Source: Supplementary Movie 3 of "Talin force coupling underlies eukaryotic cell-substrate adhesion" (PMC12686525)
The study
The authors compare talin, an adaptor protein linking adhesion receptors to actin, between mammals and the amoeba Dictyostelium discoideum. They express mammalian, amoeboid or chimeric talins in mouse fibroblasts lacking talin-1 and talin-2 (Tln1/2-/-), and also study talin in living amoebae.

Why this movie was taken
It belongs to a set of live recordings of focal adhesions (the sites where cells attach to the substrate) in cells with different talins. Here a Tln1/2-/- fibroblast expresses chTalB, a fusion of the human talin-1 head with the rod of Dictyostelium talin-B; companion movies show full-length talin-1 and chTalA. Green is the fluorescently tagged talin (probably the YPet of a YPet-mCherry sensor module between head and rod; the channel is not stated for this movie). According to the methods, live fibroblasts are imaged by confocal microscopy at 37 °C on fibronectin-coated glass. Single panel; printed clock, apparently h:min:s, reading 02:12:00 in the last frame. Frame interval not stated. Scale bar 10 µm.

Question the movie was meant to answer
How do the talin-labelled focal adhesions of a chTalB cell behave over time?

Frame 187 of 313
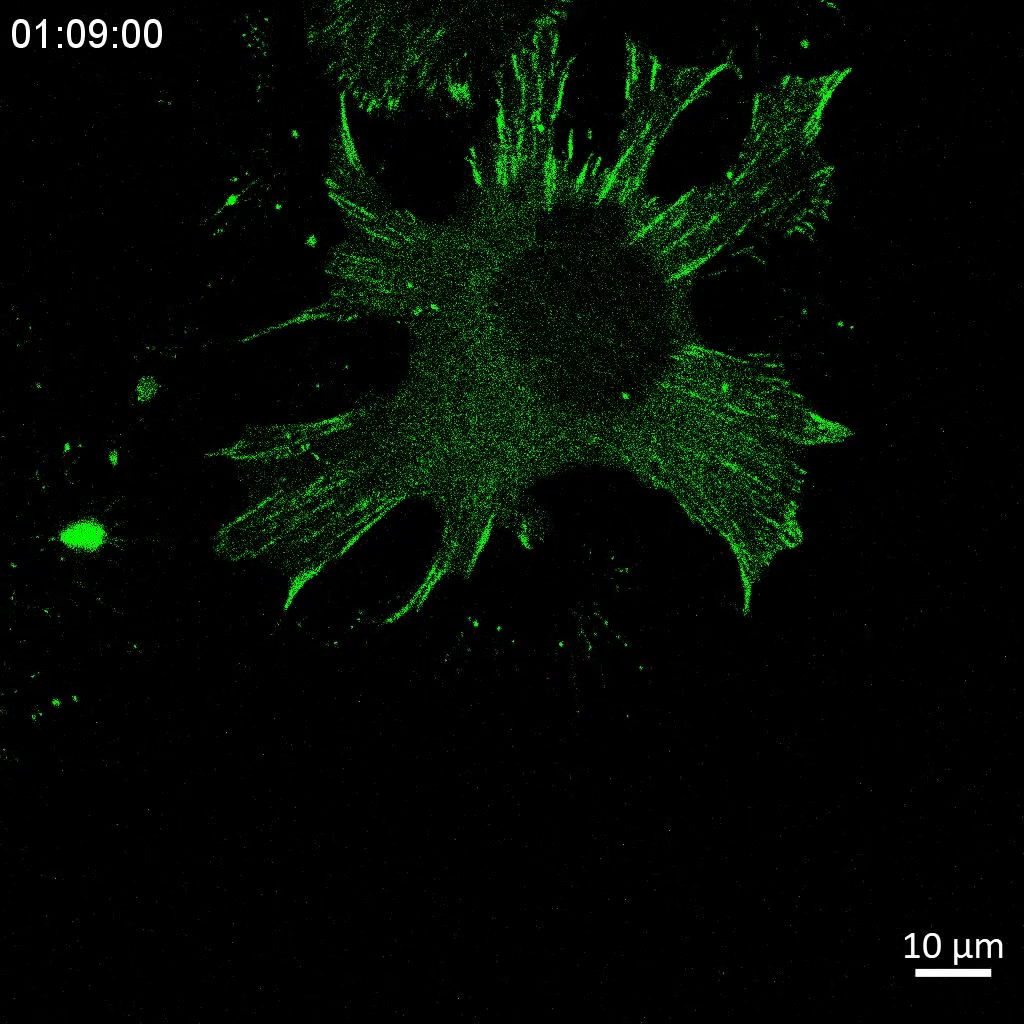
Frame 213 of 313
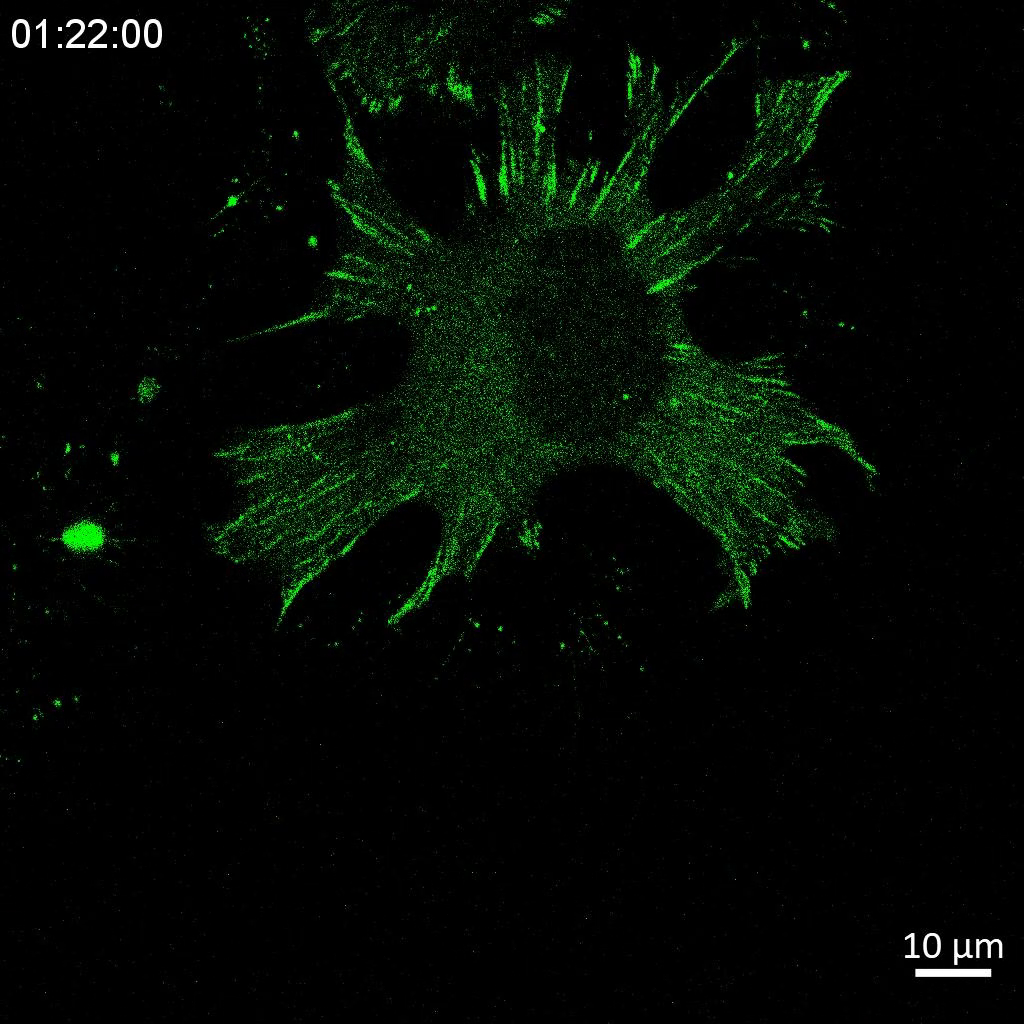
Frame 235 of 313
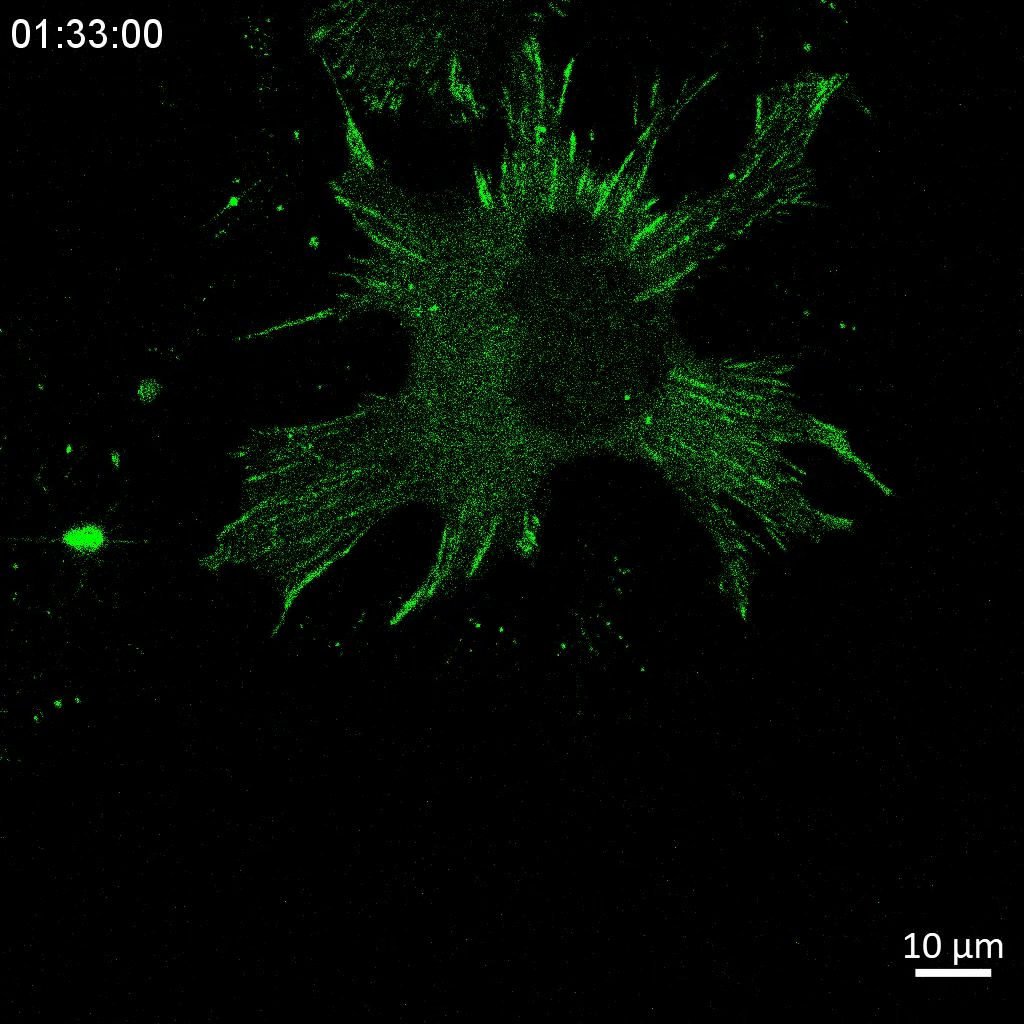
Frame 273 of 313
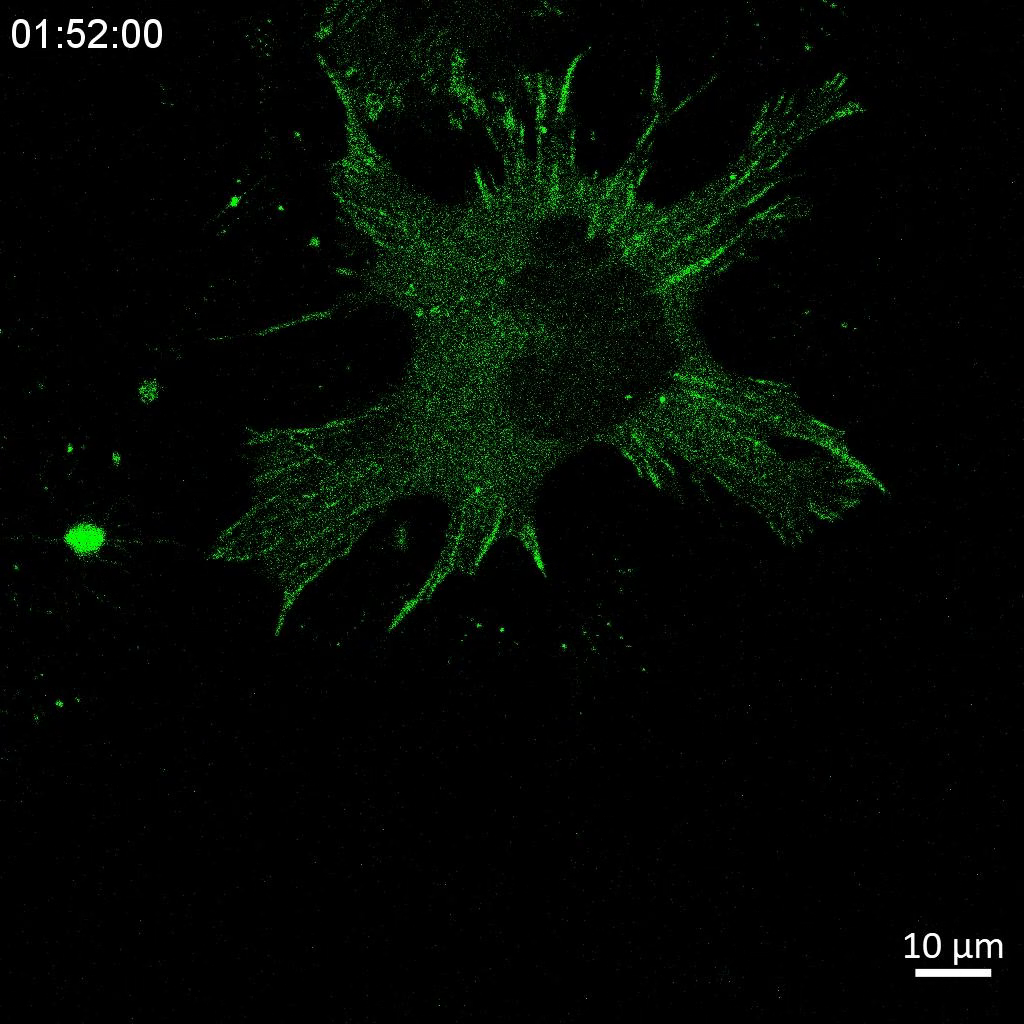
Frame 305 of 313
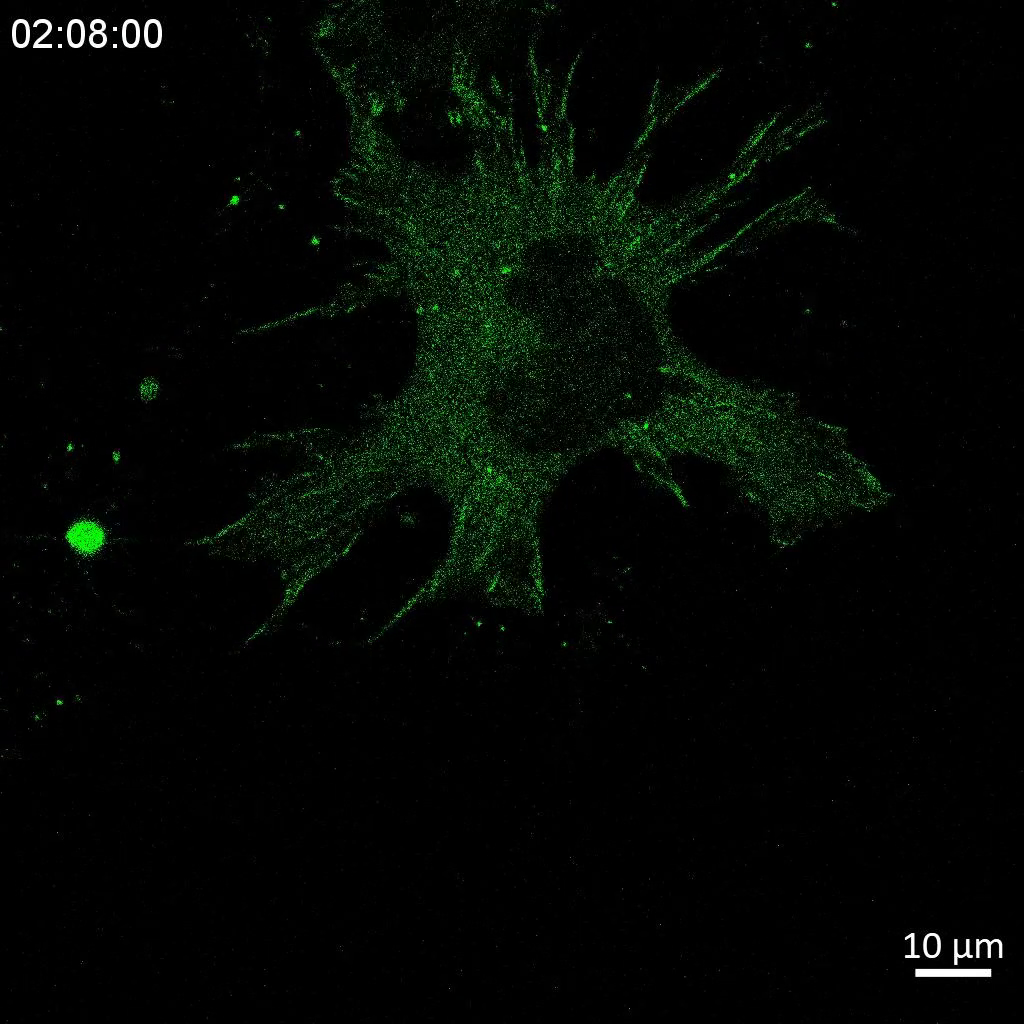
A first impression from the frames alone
The nucleus appears to change from a smooth oval to a lobed, indented shape while the anchors around it are redistributed. Seen: up to about 1:05 diffuse chTalB outlines one smooth talin-poor oval. From about 1:09 a smaller, darker compartment stands out at the end facing the top lobe. It is still there as a rounded lobe at 2:12. From about 1:45 the main body also has a notch on the side where diffuse talin is brightest. Knowledge: stress fibres anchored at adhesions can press on or indent nuclei, and the centrosome and Golgi often occupy a nuclear notch. Inference: uneven pull from the plaques crowding the base of the top lobe may squeeze the nucleus, or push out a bleb. A talin-free vacuole lying against the nucleus would look the same. The notes do not mention nuclear shape.

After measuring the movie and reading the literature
A talin-poor nucleus region becomes deeply notched
In one mouse fibroblast carrying a half-amoeba talin, the dark zone that is probably the nucleus went from smooth to deeply notched in about half an hour, but the small dark "lobe" beside it had been there from the start and kept its size.

The decisive tests cannot be run on these data: there is no DNA or lamin label, no z-stack, no actin label and no second chTalB movie. What follows concerns one cell.

The cell is a talin-null fibroblast carrying a human talin head on an amoeba rod. Talin fills its cytoplasm but is scarce in a large central body, taken as the nucleus by place and shape. The reader saw this body turn from a smooth oval into a lobed, indented form. Half of that holds.

The indentation is real in the image. With the small lobe cut off, solidity of the main body was 0.957-0.977 in all ten samples up to 81 minutes and fell to 0.852 by 129. A left notch of 0.8-2.3 µm became 6.4-7.7 µm in all six samples from 109 minutes; a separate edge trace agrees after 64 minutes, though it failed earlier. Single-image error reaches several micrometres, so only the sustained trend counts.

The lobe did not emerge. It is visible at 2-6 minutes, is hidden by overlying plaques and reappears as they clear. Its area is about 60 µm² at 3 minutes and 57 at 128. It is darker than the body in 72 of 72 images after one hour behind a thin septum, as a vacuole would be; yet it matches the adjacent body early and nearly so late, as a nuclear lobe would. Its identity stays open.

The cause of the notch is untested. Pulling by plaques gets no support: the notch lies on the left flank, its distance to adhesions has no trend, and adhesion contrast falls meanwhile. Loss of flattening also lacks support: body area did not fall and the footprint shrank only about 10%. Cytoplasm in the notch is not consistently brighter. A small focus change in a single plane remains possible, although debris shows no steady blur. I favour a local indentation of unknown cause, at about 65%.

Controls are weak. The chTalA nucleus narrows without a progressive notch, but the measure is noisy there; the talin-1 nucleus looks oval, yet its masks failed.

The source paper shows what appears to be this cell only at 0-60 minutes for adhesion kymographs and treats nuclei only for YAP; Fig. 1 adds nothing on nuclear shape. The nearest known result is nuclear deformation with stable stress fibres and enlarged adhesions after ADF/cofilin loss. What remains new is one timed, unlabelled example, of low interest until it is labelled and repeated.

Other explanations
A. Pull or compression from top-lobe plaques squeezes out a bleb (reader). As origin of the lobe during this movie: about 5-10%. Against: area similar at 3 and 128 min. As contributor to the notch: about 15%. Against: notch is on the left flank, its distance to detected adhesion signal (1.6-7.8 µm) has no trend, adhesion contrast falls 53.5 to 27.6 while it deepens. For: actomyosin can deform nuclei; traction and actin were not imaged.
B. Vacuole beside the nucleus (about 40% for the lobe). For: darker than the body in 72/72 images after 1 h though small objects blur more; septum. Against: as dark as the adjacent body at 3-7 min and nearly so at 125-128; moves with the body; stable for 2 h.
C. Focal-plane or height change exposing an existing concavity (about 25-30% for the notch). For: single plane; cytoplasm signal rose 24 to 47 and adhesion contrast halved. Against: cytoplasm nearly level after about 90 min while the notch deepened; two stationary debris spots show no steady blur. Not excluded.
D. Noise, bleaching, display scaling or repeated frames: rejected for the sustained notch (<5%).

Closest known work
Nearest: PMC4678118 (opened). ADF/cofilin-1 loss gives stable stress fibres, enlarged focal adhesions and LINC- and myosin-dependent nuclear deformation. Same: large persistent adhesions with a deformed nucleus. Differs: keratinocytes and carcinoma cells, lamin/DNA labels, many cells, tested cause, no talin. Left as new here: only a timed example in one chTalB cell, cause unknown.
PMC5527285 (opened): excess actomyosin contractility deforms and fragments interphase nuclei; cancer cells with envelope and DNA markers.
PMC10308086 (opened): surplus lamina area permits folds when nuclei are less flattened; model and fixed cells. The steady body area here does not support this route.
PMC13650492 (abstract only): nuclear wrinkles in epithelia.
PMC11217342 (abstract only): KANK1-talin link, contractility and adhesion sliding; nuclear shape not mentioned in the abstract.
No nuclear-shape paper on talin rods or chTalB turned up in 10 searches or fewer.

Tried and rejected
Left-edge trace before 64 min (false spikes). Automatic talin-1 masks, two versions (failed). chTalA notch depth as a clean negative (too noisy). Darkness as proof of a vacuole (weakened by early and late equality). Notch-to-adhesion distance as a test of pulling (no trend). Loss of nuclear flattening as the cause (body area did not fall). Brighter talin in the notch (inconsistent, 0.84-1.18). Lobe intensity before 60 min in a check (contaminated by plaques). A check returned nothing and a check was a syntax error.

